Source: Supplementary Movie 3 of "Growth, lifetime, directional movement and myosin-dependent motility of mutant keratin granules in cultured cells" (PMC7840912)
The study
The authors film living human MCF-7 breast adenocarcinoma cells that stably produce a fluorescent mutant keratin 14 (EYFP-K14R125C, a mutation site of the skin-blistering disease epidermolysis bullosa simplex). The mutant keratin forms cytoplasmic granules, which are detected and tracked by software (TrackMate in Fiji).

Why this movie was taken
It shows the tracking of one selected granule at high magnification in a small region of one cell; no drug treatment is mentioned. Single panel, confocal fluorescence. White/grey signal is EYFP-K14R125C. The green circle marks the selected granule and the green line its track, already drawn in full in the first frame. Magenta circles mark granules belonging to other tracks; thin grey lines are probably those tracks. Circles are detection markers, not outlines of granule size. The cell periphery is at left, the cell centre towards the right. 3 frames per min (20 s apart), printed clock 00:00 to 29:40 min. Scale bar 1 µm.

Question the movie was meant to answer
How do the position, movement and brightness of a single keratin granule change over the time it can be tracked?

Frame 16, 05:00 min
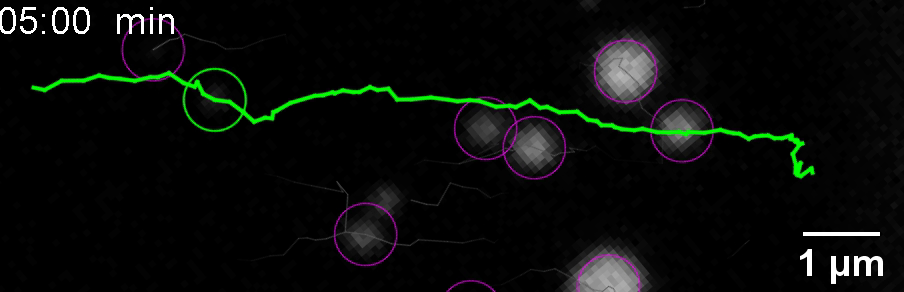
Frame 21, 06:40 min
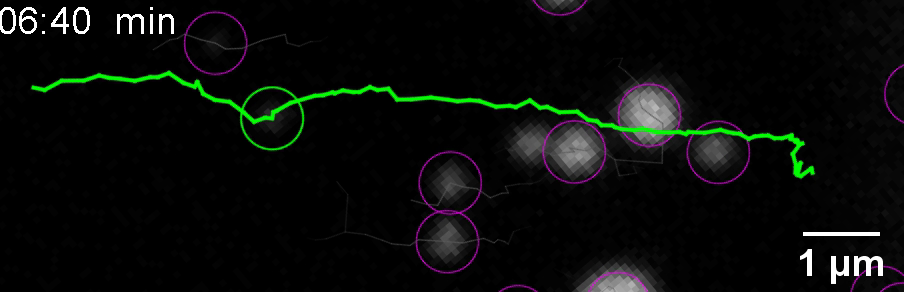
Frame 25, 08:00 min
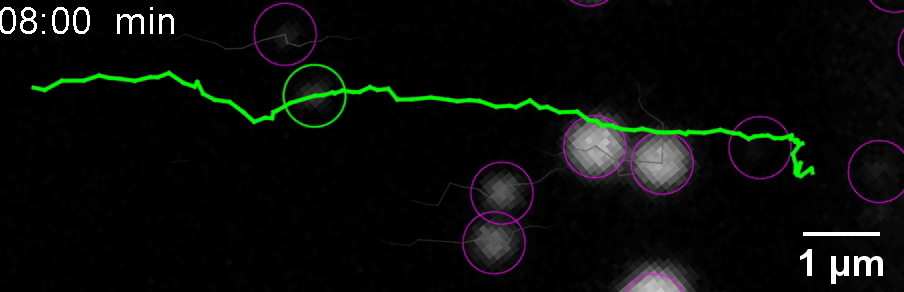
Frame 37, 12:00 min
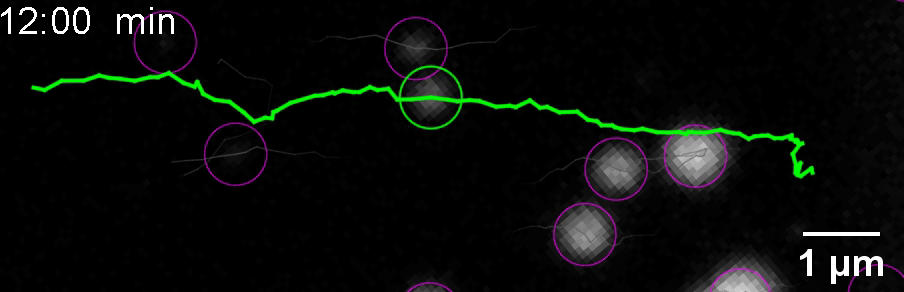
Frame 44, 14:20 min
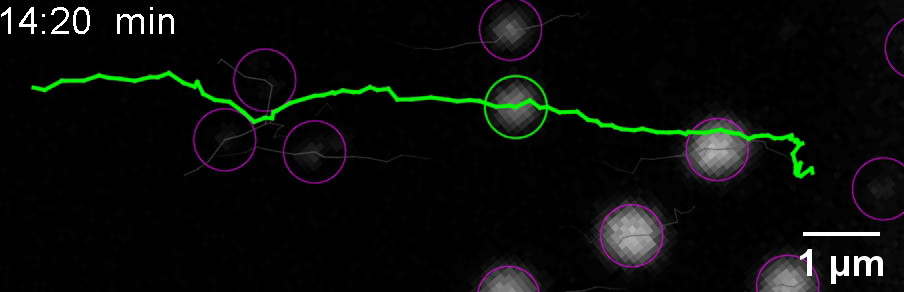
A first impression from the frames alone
Two granules that run abreast for about 20 min have opposite fates at the same depth. Seen: following the neighbour marked at 05:00 through the sheets, it draws level with the selected granule by about 14:20, stays at similar depth roughly 1.4 µm to the side, and becomes the very bright body that fuses at 27:00. A third bright granule at the lower border lies in the same rank from about 16:40. The middle member dissolves after 25:00 while the flanking ones persist, and one brightens. Depth, age since detection and imaging history are closely matched. Inference: a local or granule-intrinsic switch, such as composition, partner keratin, phosphorylation or a size threshold, decides when loss starts. The survivor may also have absorbed a partner at the upper border around 17:00, so size may protect it.

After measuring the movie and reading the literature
Neighbouring keratin granules dissolve in turn, not oppositely
Three keratin granules that seem to meet opposite ends in a cropped movie all start shrinking at the same depth of the cell; the apparent survivor was larger, fused repeatedly with others, and disappeared about 14 minutes later.

What cannot be tested comes first: no reporter for phosphorylation or partner keratins exists here, and fusion cannot be blocked. The measurements come from one cell. What can be tested is whether neighbours at the same depth really meet opposite fates, and they mostly do not.

The reader saw two mutant-keratin granules travel inwards side by side, after which one dissolved and the other brightened. The companion is real. Movie 3 is a 45-degree rotated crop of Movie 1, starting 32 frames in, so the same granules can be followed for another 19 minutes.

The two were not equals. At 17:00 the neighbour was smaller (area 52 against 83); it then merged in a cluster of at least three granules and was larger afterwards (124 against 94) and slightly further out.

All three members of the rank entered loss at nearly the same depth. The selected granule disappeared in about 6 minutes. The lower flanker, described as persisting, peaked two frames later and lost more than half of its area before a newcomer hid its end. The upper survivor fused, shrank, fused, shrank, fused again and vanished 14 minutes after the selected granule.

In the whole cell, 151 of 174 matched neighbours also entered loss, with a median delay of 1 minute. Loss begins in a narrower ring than random times on the same tracks would give (sd 12.7 against 23.9 px). Larger granules take longer to vanish, and the 14 tracks that regained area after onset lasted longer.

Several results limit this. Twenty-three partners had no detected loss phase, only 90 were seen to shrink to almost nothing, and many tracks end at contacts. Pairs overlap. The 14-minute gap is beyond the 95th percentile (8.9 minutes), so this pair is unusual in degree. Regaining area requires surviving, so fusion as the cause of delay remains inferred, and modest intrinsic differences in rate are possible. Areas come from a saturated display. Bleaching or focus are unlikely because neighbours brighten in the same frames. Movie 4 shows one large fused body dissolving, but its cell could not be identified.

The source paper already reports the inner dissolution zone and the longer life of fusing granules (25.8 against 18.5 minutes), and its Fig. 5I-L runs longer after the maximum for fusing granules. The pair comparison and refill cycles are not plotted there, but they follow from it. The finding is ordinary and the proposed switch is unsupported.

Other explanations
1. Granule-intrinsic or local switch giving opposite fates. For: one fades in the crop while others stay bright; 23 of 174 partners have no detected loss phase; 2 of 174 were alive at movie end more than 10 min after the other's onset. Against: all 3 rank members decline. Molecular cause is untestable here (no phospho-keratin or K8 reporter). 0.04.
2. Modest intrinsic rate differences on top of the shared zone. For: rates of 3.9-12.2 px/frame, the weak size correlation, and the extreme 14-min delay. Against: mixed with size, fusion and saturation. Not excluded, about 0.3, compatible with the main reading.
3. Large fused granules escape dissolution. Against: of 263 large tracks that ended, 241 had fallen to half their maximum or less and 146 to near nothing; 22 had not fallen to half, probably merging or lost links, not checked one by one. In Movie 4 one three-granule body fades within about 5 min (seen, not measured). 0.03.
4. Focus drift or bleaching. Against: projection of 5 planes; neighbours in the same frames brighten while the selected one fades. 0.02.
5. Identity error. The neighbour is a composite body after m53-58; this weakens "same granule" but does not create the result.

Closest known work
PMC7840912 (opened): nearest, the source itself. Same: inner dissolution zone, fusing granules live longer, longer post-maximum curves for fusing granules. Left as new: only the neighbour-pair count and the refill cycles of one body.
PMC7177522 (opened at passages): model of particles that disassemble while carried inwards; no single-granule fate or fusion data in the passages read.
PMC4379186 (not opened) and PMC8714116 (not opened): turnover and aggregate models, known from listings only. The original paper on this cell line (reference 9) was not found in the searches.

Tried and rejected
Unrotated and polar matches of Movie 3 to Movie 1 failed; diamond-shaped pixels revealed the 45-degree rotation. Movie 4 could not be placed in Movie 1, tried at 45-degree steps only. Lower-flanker brightness is measurable in few Movie 3 frames; that script stopped with an error on an early granule, and areas were used instead. "Early2" and "early3" were the same granule and the "early1" peak is inflated by fusion, so they show only that two granules ended at x=215-216. The lower track after m94 jumps to newcomers and was not used. A cause of the delay (removing or blocking fusion) cannot be tested in these movies.

